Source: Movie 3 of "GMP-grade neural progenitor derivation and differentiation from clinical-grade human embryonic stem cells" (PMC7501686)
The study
The authors adapt research protocols to clinical-grade (GMP) reagents, to make long-term neuroepithelial stem cells (lt-NES, an expandable neural progenitor) from human embryonic stem cell lines, and test how these progenitors grow and differentiate.

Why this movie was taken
It belongs to the test of spontaneous differentiation. lt-NES are plated at 40,000 cells/cm2 on laminin 521; the next day the medium is changed to one without the growth factors EGF and FGF (DMEM-F12/N2 and Neurobasal/B27, 50:50, plus cAMP), and the protocol runs for 21 days. The text cites the movie for lines NES7 and NES8; which line is shown is not stated. It appears to be a single grey-scale transmitted-light (phase contrast) field, with no fluorescent marker. No clock, scale bar or label is visible in the two frames checked; frame interval and exact period filmed are not given. Many file frames are repeats (about 52 distinct).

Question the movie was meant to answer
How do the shape, number and arrangement of the cells change, if at all, during culture without the growth factors?

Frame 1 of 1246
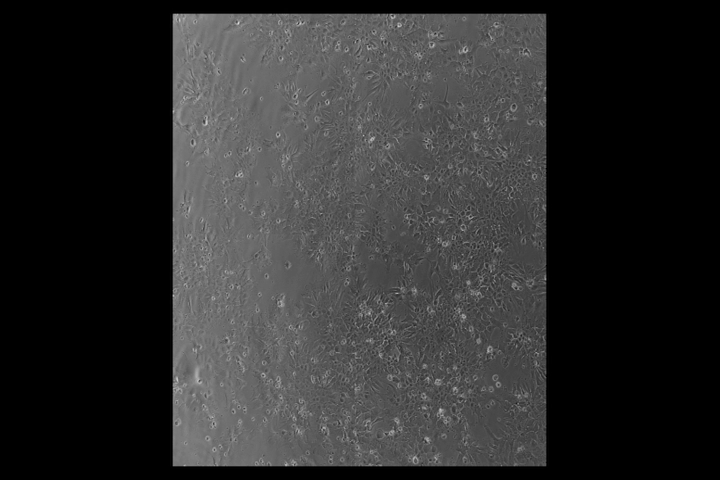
These cells are lt-NES, neural progenitors derived from human embryonic stem cells, and they grip the laminin 521 coating through integrins, in lt-NES-type cultures probably mainly α6β1. EGF and FGF normally drive ERK signalling that keeps such progenitors dividing and holds back differentiation. Once both factors are withdrawn, progenitors in comparable cultures gradually leave the cell cycle and become neurons, with some glia later, while the added cAMP probably supports neurite growth and survival through PKA and CREB. The movie asks how cell shape, number and arrangement change under this regime; without a marker, it cannot by itself establish identity.

At the start the progenitors have attached and spread into an uneven, mostly single-layered sheet. Many are short, spindle-shaped or polygonal, and neighbours line up in streams or fan out from denser clusters, as neuroepithelial-type cells often do when they keep contact with one another. Smooth patches of bare laminin remain between the groups, leaving room to divide or migrate. Scattered round, bright cells sit on or among them; these could be mitotic, poorly attached or dying, and one frame cannot separate these. No long neurite network is resolved, which fits an early, largely undifferentiated state, although fine processes could escape detection at this magnification.

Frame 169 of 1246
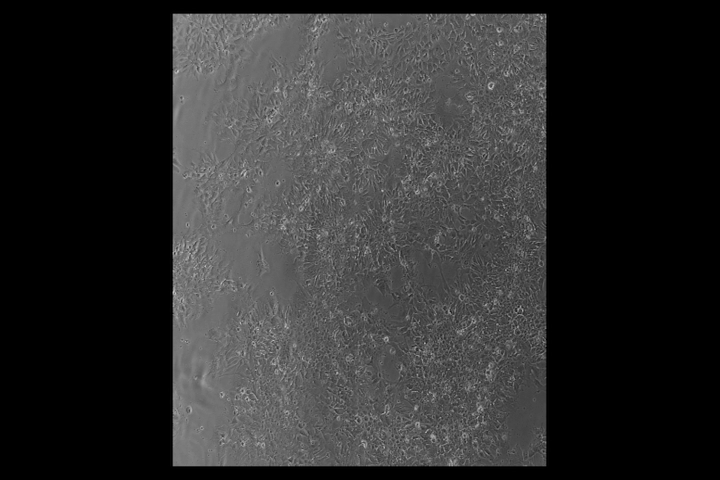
The progenitor sheet first fills in, then suddenly looks patchy again. Up to about frame 141 the cells become more numerous and evenly spread, and most of the smooth patches close, including patches that stay in view throughout. Continued division after EGF and FGF loss is the likely cause, because progenitors take time to leave the cell cycle, though migration also redistributes cells and no individual division can be followed here.

The change by frame 169 is abrupt: closely packed, spindle-shaped cells now border clear areas, a few elongated cells or processes extend into these areas, and fewer round, bright cells remain. Part of this is a sideways move of the field, by roughly an eighth of its width, because a mark at the sparse edge of the sheet, last seen at about frame 25, comes back into view. The clear areas are widest in that edge strip but reach further in than the move explains, and small ones also open in the interior, so some cells were probably lost or drawn toward neighbours; detachment at a medium change would fit, but cells cannot be matched one for one across this step. Neuronal differentiation is not yet evident, as no neurite network is resolved.

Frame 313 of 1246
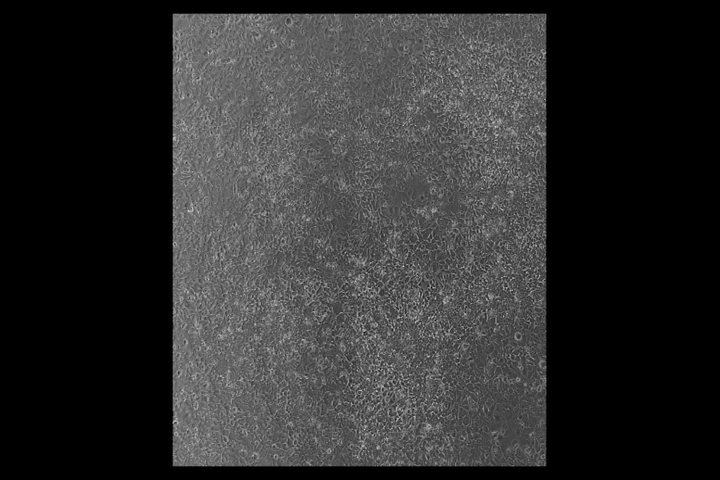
The progenitors recolonise the bare laminin and then pack into a nearly continuous, crowded sheet. Cells enter the clear areas first, closing most of them by about frames 217 to 241, and the later change is mainly compaction: outlines become smaller and closer, and the long spindle shapes give way to short, polygonal ones. Migration from the gap edges could explain the early closure, but higher density across most of the field points to net cell gain, probably from divisions continuing after EGF and FGF withdrawal. The last sparse edge strip disappears partly because the field moves off it again between frames 241 and 265.

By frame 313 the densest patches scatter more light, suggesting taller or partly overlapping cells, though focus may contribute. Fewer round, bright cells stand out, which could mean fewer dividing or loosely attached cells, or that crowding hides them.

The quick refilling shows that whatever cleared the patches at frame 169 did not stop the cells covering laminin again. Crowding may favour cell-cycle exit, but no neurite network is resolved yet.

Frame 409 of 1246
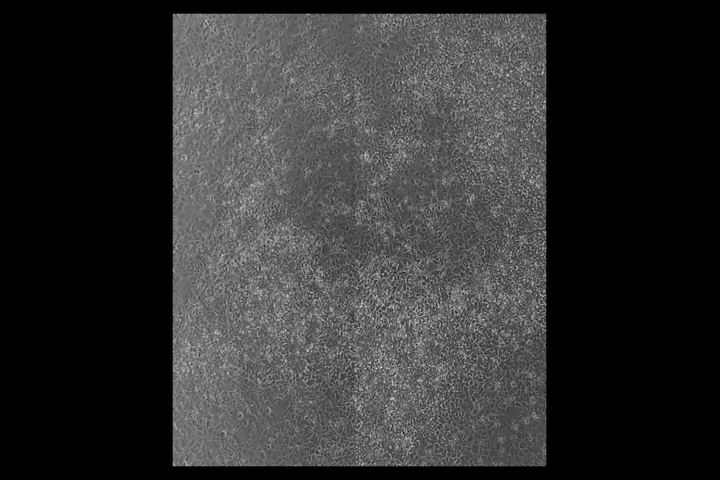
The progenitors keep compacting: the finely packed areas widen and merge into a broad band through the middle and lower sheet, while the last small bare patches in the centre mostly fill with cells. Looser areas with larger, more separate outlines persist beside this band, so crowding stays uneven. The gain is modest and not steady, because the texture turns dense almost everywhere around frame 345 and loosens again by frame 361; a swing that fast and reversible is more likely focus than cells piling up and dispersing.

Divisions continuing after EGF and FGF withdrawal are still the likeliest source of the added cells, with local movement filling gaps, though no division can be followed. The packed cells have probably narrowed and grown taller, as neuroepithelial-type cells often do when crowded. Fewer round, bright cells stand out than at frame 313, but crowding could hide them. No neurite network is resolved, so the visible response remains crowding rather than overt neuronal differentiation.

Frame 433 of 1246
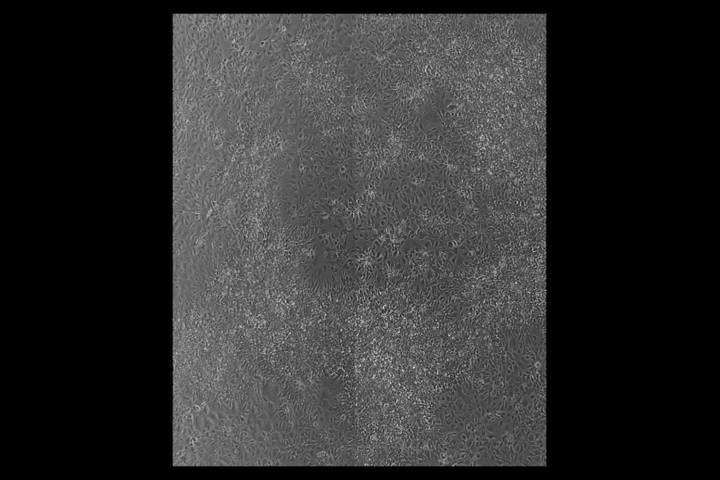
The progenitor sheet loosens locally: smooth, cell-free patches reopen through its centre and lower part, while the dense regions around them stay packed. Cells beside the gaps are longer and more separate, and many line up pointing into the clear space, like a fringe. Between the gaps, some gather into small, bright clusters with cells radiating outward.

The broad layout of dense and loose regions persists, and two gaps lie near small clear spots already present at frame 409, so local opening looks likelier than a new field. Cells were probably lost or pulled toward neighbours by cell adhesion and actomyosin tension; growth-factor withdrawal or a medium change could contribute. The fringe fits edge cells stretched by that tension or starting to crawl back in.

The radiating clusters resemble rosettes, but no lumen is resolved. The straight edge of the lower dense area is probably an image-tile join, so I earlier read too much into that band. No neurite network is evident.

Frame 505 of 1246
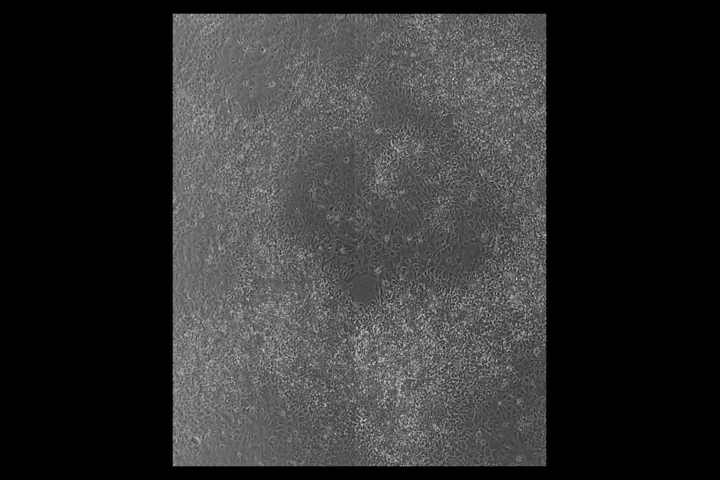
The progenitors close most of the gaps that opened earlier, while new ones open elsewhere, so the sheet is remodelling locally rather than coming apart. Cells refill the lower clearings first. Another small central gap then persists and widens slightly before cells cover it. Crowding spreads around the looser central zone, probably through migration and continued division, though neither can be followed cell by cell.

Inside that zone many of the small radiating clusters join, from about frame 457, into a larger, curved, light-scattering island fringed by elongated cells. This is local aggregation within loose territory, and cell adhesion is a likely cause. Rosette-like growth is typical of lt-NES cultures (PMC3260177), so the clusters could have begun as rosettes, but no lumen is resolved.

The new, nearly circular clearing at the edge of the dense region appears within one sampled step. Cells curve around or point away from its rim, and a few thin lines cross it. Tension in the packed sheet could have pulled a weak spot open and rounded it, with the lines as stretched processes or tethers; local detachment or a very flat cell could look similar. These isolated lines do not establish neuronal differentiation.

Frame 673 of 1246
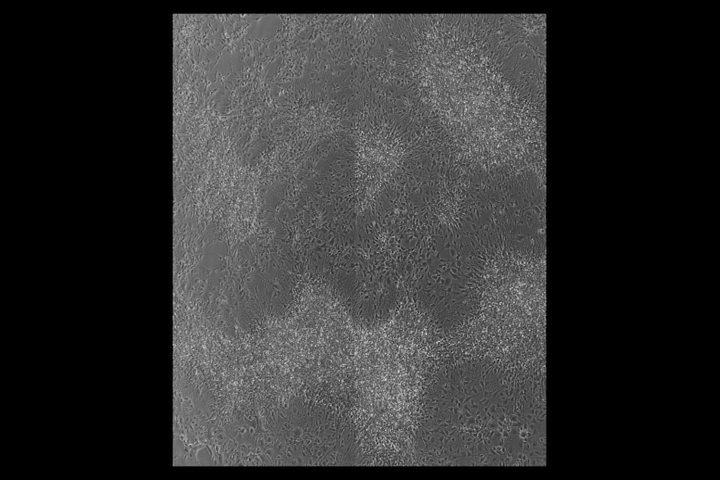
The progenitor sheet separates into dense, light-scattering domains divided by looser territory. Cells first invade the round clearing, splitting it by frame 529 and covering it by about frame 561, and crowding holds until about frame 589. Then, within one sampled step at frame 601, the loose territory opens beyond the centre: the densely textured share of the field falls from about two thirds to a half. It spreads sideways to the margins by frame 625, and by frame 673 the domain borders are sharper, the upper sheet has thinned and small bare patches have reopened.

Cells at many borders are elongated and point outward from the dense domains, while those in the loose zones are smaller and more separate, with clear space between them. The layout stays recognisable across this step, although focus may exaggerate its size. Cadherin adhesion and actomyosin tension could gather the cells into thicker masses and stretch those at the edge. Cell loss from the loose zones, or outward migration by the fringe cells, could contribute; the straight domain edges are probably tile joins.

In other neuroepithelial stem cells kept without EGF and FGF, cell bodies cluster increasingly as they become neurons (PMC8121988), so this separation may be an early sign of differentiation. The fringe is not proof of neurites, and no network is resolved.

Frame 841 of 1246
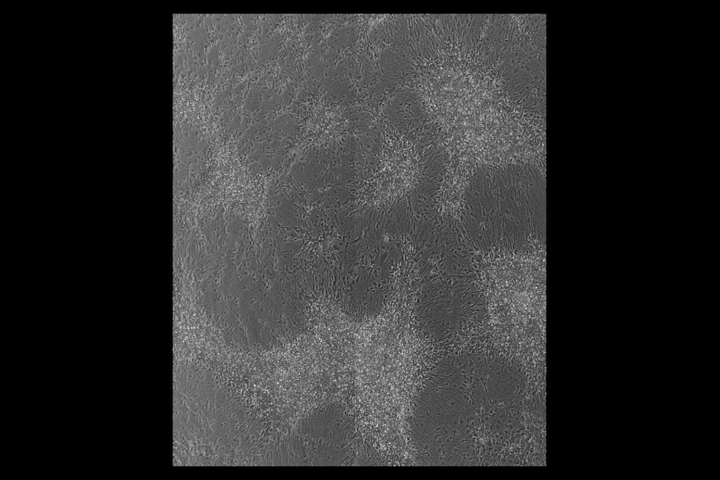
The progenitors hold the dense and loose pattern rather than continuing to pull apart, and remodel it slowly. The upper and lower dense masses keep their positions while many borders become smoother and more rounded. The lower mass extends a narrow arm toward the central island, and the upper mass joins a small neighbouring cluster. The left-hand dense region thins, so cells are probably moving between regions, though loss or flattening there is possible.

Cells in the clearing between the two dense masses on one side now lie in parallel, spanning it from border to border. Alignment rises steadily in the loose zones but not inside the masses. Tension between adhesive masses could align the cells, as could migration along shared tracks. Many of the lines in the clearings are thinner than the neighbouring cell bodies, so thin processes are probably among them; whether they are neurites or glial-type processes cannot be told.

Many loose zones now look finer and more evenly covered, and most of the bare patches in the upper sheet have filled with this fine texture. Spreading cells or processes could cover laminin in this way without new cells.

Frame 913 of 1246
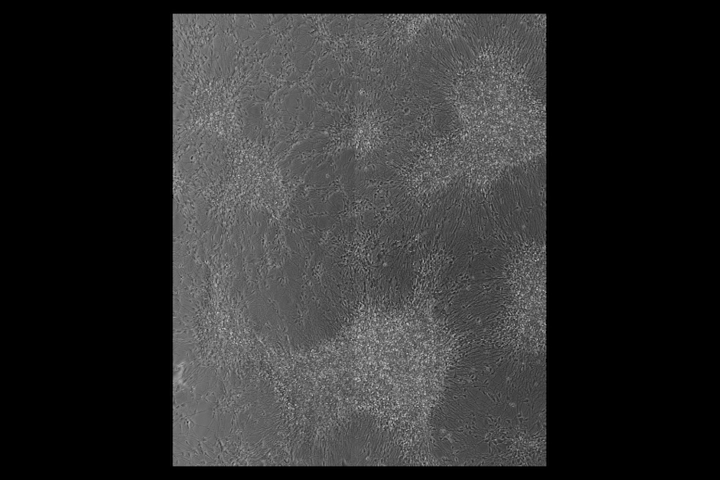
The progenitors gather into fewer, more compact masses, and the territory between them is drawn out into aligned strands. The central island closes the gap to the upper mass and has joined it by frame 913, while the lower mass becomes rounder and its arm toward the island loosens. The packed bridge between the two lower masses thins: its short, crowded cells give way by frame 889 to long, parallel ones spanning the space, and they remain so at frame 913.

Cadherin adhesion and actomyosin contraction could pull the masses together and stretch the linking cells, which strengthens the tension explanation, although migration along the bridge could also thin it. Most masses shift together in the same direction between frames 889 and 913, so the field moved; the right-hand mass looks smaller partly because it is cut off.

In the upper sheet, strings of cells outline rounded, sparse patches. Around the upper mass, streaks now radiate outward like spokes, some far longer than a cell body. Differentiating neuroepithelial stem cells elsewhere form clusters of cell bodies connected by bundled projections (PMC8121988), and this layout increasingly resembles that. Bundled neurites are therefore a reasonable reading, but without a marker, chains of elongated cells or glial-type processes remain possible.

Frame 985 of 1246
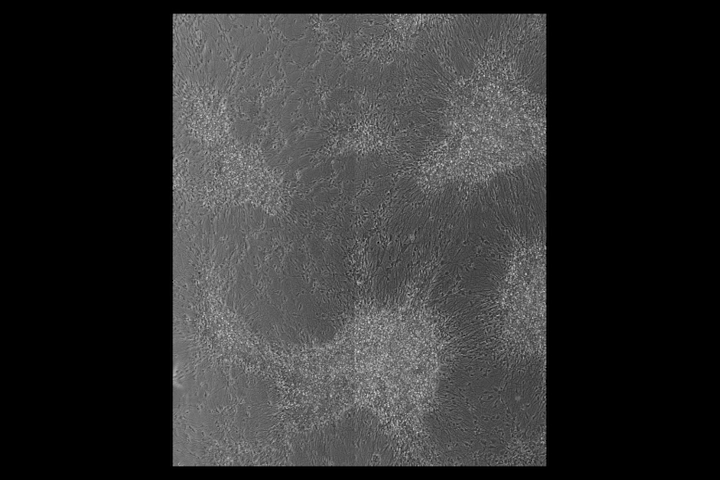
The progenitors tighten the existing masses more than they rearrange them. The two left-hand clusters, loose and speckled at frame 913, become denser and sharper-edged by frame 985. The former island is drawn into the upper mass as a shorter, compact lobe. The lower mass narrows in its left part, and a curved band of cells now links it more clearly with the cluster beside it around the rim of the large clearing. Its arm toward the centre stays frayed into strands. Cadherin adhesion and cortical contraction would favour such rounding and probable thickening.

Parallel cells still span the gap between the lower and right-hand masses, whose width barely changes. Tension may therefore be balanced by grip on laminin, rather than drawing these two masses together; my picture of masses being pulled together does not hold at this bridge. In the upper sheet, the strings around sparse patches become less distinct as cells disperse. Finer processes could lie within the strands, but neither neurites nor neuronal identity can be established.

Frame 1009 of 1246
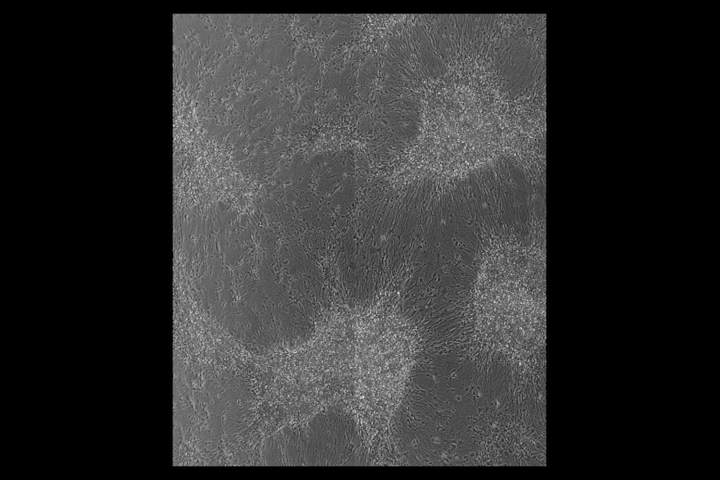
The progenitors keep the same network of masses and tighten it at selected edges. All masses move sideways together by a similar amount, so the field shifted again, and the right-hand mass looks larger mainly because more of it is in view.

Allowing for that, the upper mass gains a steeper, concave border beside a smoother clearing. The small central cluster flattens into a narrow arc above another rounded clearing, and the two left-hand clusters become more continuous. Such curved rims fit adhesive, contractile cells pulling along an edge while their neighbours hold onto laminin, although cells migrating out of the clearings could leave the same shape.

Parallel cells still span the lower and right-hand masses across an almost unchanged gap, which supports the balance of tension and grip proposed earlier. A small oval clearing beside the lower mass has a thin rim; a very flat cell or a local opening could explain it. The large clearing below the bridge is not empty: lines thinner than the scattered cell bodies run across it, so fine processes probably cover much of the laminin between the masses, though their cell type is unknown.

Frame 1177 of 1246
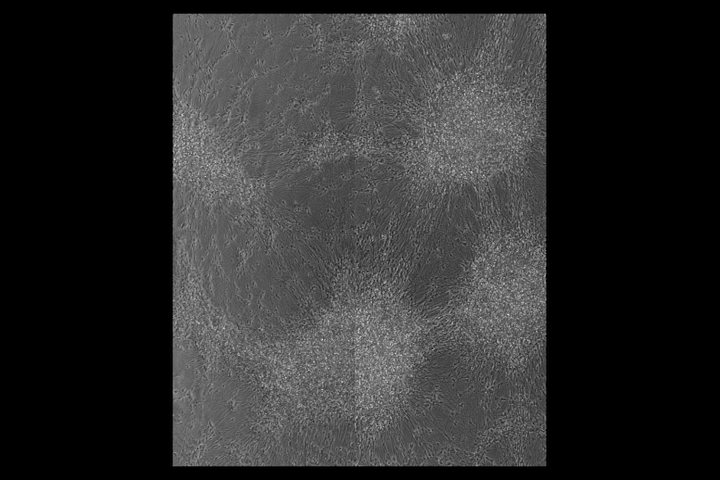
The progenitors hold the same main masses, but their borders change from sharp and scalloped to rounded and diffuse, with more elongated cells and streaks radiating from them. The change comes mainly in two steps. The larger falls between frames 1081 and 1105: the notch beneath the lower mass fills, the bridge between the lower and right-hand masses shortens by roughly a fifth, and the upper mass loses the tail of its slanting lower edge. Cells in the bridge then become more crowded. The second comes between frames 1153 and 1177: the upper mass rounds off, the pocket at its rim partly fills, and the central cluster thickens and links to it more broadly, while parallel strands connect the upper and right-hand masses.

The balance between tension and laminin grip therefore seems to hold until about frame 1081, then settle at a shorter spacing. Contraction of the bridge could draw the masses together, but the fraying rims fit cells migrating outward along aligned neighbours at least as well, or contractility easing at the edges. Focus may soften the borders, but it would not fill the notch.

Between changes like these the fine pattern now partly carries over from one image to the next, as it did not early on, so cells or their processes are staying put longer. Among the slender cells and streaks, lines thinner than cell bodies probably include processes, but they cannot be assigned to neurons.

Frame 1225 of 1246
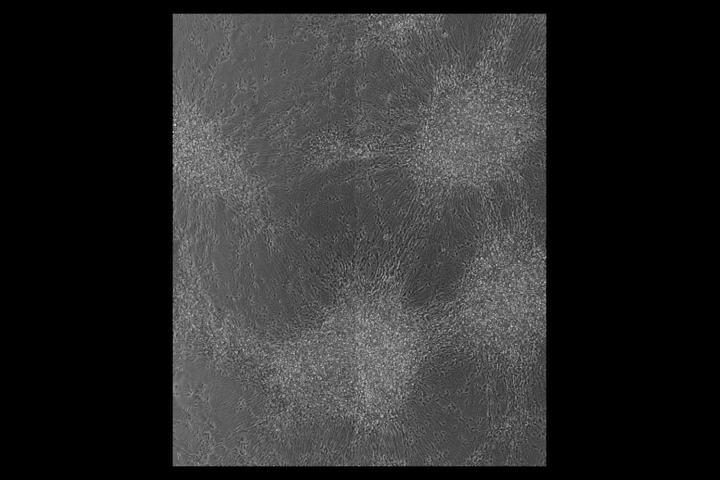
The progenitors keep the same masses and mostly remodel the links between them. A smooth pocket reopens beside the upper mass by frame 1201 and is partly closed again by frame 1225. The cells between this mass and the central cluster are meanwhile gathered into a narrower cord of aligned strands. Tension along the cord could bundle cells or processes this way, as could migration along neighbours.

The right-hand mass does not advance clearly further, and its rim loosens, with strands trailing downward toward the small cluster below it. The bridge to the lower mass stays crowded and close to the shorter length it reached by frame 1105, which fits a new balance between tension and laminin grip.

In the upper-left sheet, the strings of cells break up into more evenly scattered cells lying on a mat of fine lines, which suggests dispersal, although local loss is possible. The lower mass's fringe remains radial. Clusters of cell bodies joined by strands are what differentiating neuroepithelial stem cells form elsewhere (PMC8121988), and the fine lines are probably cell processes. The movie still shows reorganisation that is consistent with neuronal differentiation rather than proof of it, because no marker separates neurites from glial processes or slender cells.

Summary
Lt-NES progenitors grip laminin 521 and one another. Losing EGF and FGF should weaken the signals that keep them dividing, but no cell-cycle exit can be seen here. At frame 1 they form a patchy sheet of short, spindle-shaped or polygonal cells. Cell coverage rises to about frame 141. The sudden patchiness at frame 169 is partly a sideways move of the field back to a sparse edge strip and probably partly real cell loss or retraction. Cells then refill to a crowded, nearly continuous sheet by frames 313 to 409, probably through continued division plus migration. Gaps open and close locally from frames 433 to 589, while small clusters join into a central island. From frame 601 the sheet separates into dense masses and looser territory, clearly by frame 673, and the masses become more compact by frame 985. Cadherin adhesion and actomyosin tension probably gather the cells, with laminin grip resisting, though migration could contribute. From about frames 841 to 913 aligned strands and fine lines link and radiate from the masses; borders become rounder and more diffuse in two steps, by frames 1105 and 1177. Lines thinner than cell bodies are probably processes, but their cell type is unknown.

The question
The movie answers this partly. Arrangement changes most clearly: a patchy sheet (frame 1) becomes crowded (frames 313 to 409), then separates into dense masses (frames 601 to 985) joined by aligned strands (from about frame 841 to the end). Shape changes too: outlines become small and polygonal during crowding, and later many cells outside the masses are elongated and aligned. Local alignment there rises by about three quarters between frames 385 and 1105, while inside the masses it stays flat. Number appears to rise until about frame 409. Afterwards it cannot be judged, because cells in the masses are crowded and probably overlap, and the field shifts. The end pattern resembles the clustered cell bodies with bundled projections described for differentiating neuroepithelial stem cells (PMC8121988). Without a clock, marker or control with growth factors over the same period, the movie cannot date these changes, attribute them to withdrawal, or show that neurons formed.

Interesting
First, dense masses emerge from a nearly continuous sheet (frames 409 to 985), with the sharpest loosening in one step at frame 601. This could reflect adhesion and contraction overcoming laminin grip, perhaps as cells differentiate. I am confident of the pattern, moderately of the mechanism. Blebbistatin, N-cadherin blocking and different laminin doses would test it, with a control kept in EGF and FGF.

Second, cells and fine lines between masses align across the gaps, and strands already radiate from the upper mass by frame 913. They could be stretched cells, migrating cells, glial-type processes or neurite bundles. Alignment is clear; identity is unknown. Sparse membrane labelling with live tracking, then βIII-tubulin, MAP2, nestin and GFAP staining, would separate these, and laser cutting would test tension.

Third, gaps repeatedly open and close (frames 433 to 589), including a rounded clearing half invaded by frame 529 and covered by about frame 561. The sheet may repair local tears or losses, but detachment or medium changes could open them. I am moderately sure of closure, unsure of the cause. Nuclear tracking with division and death reporters, logged against medium changes, would test this.

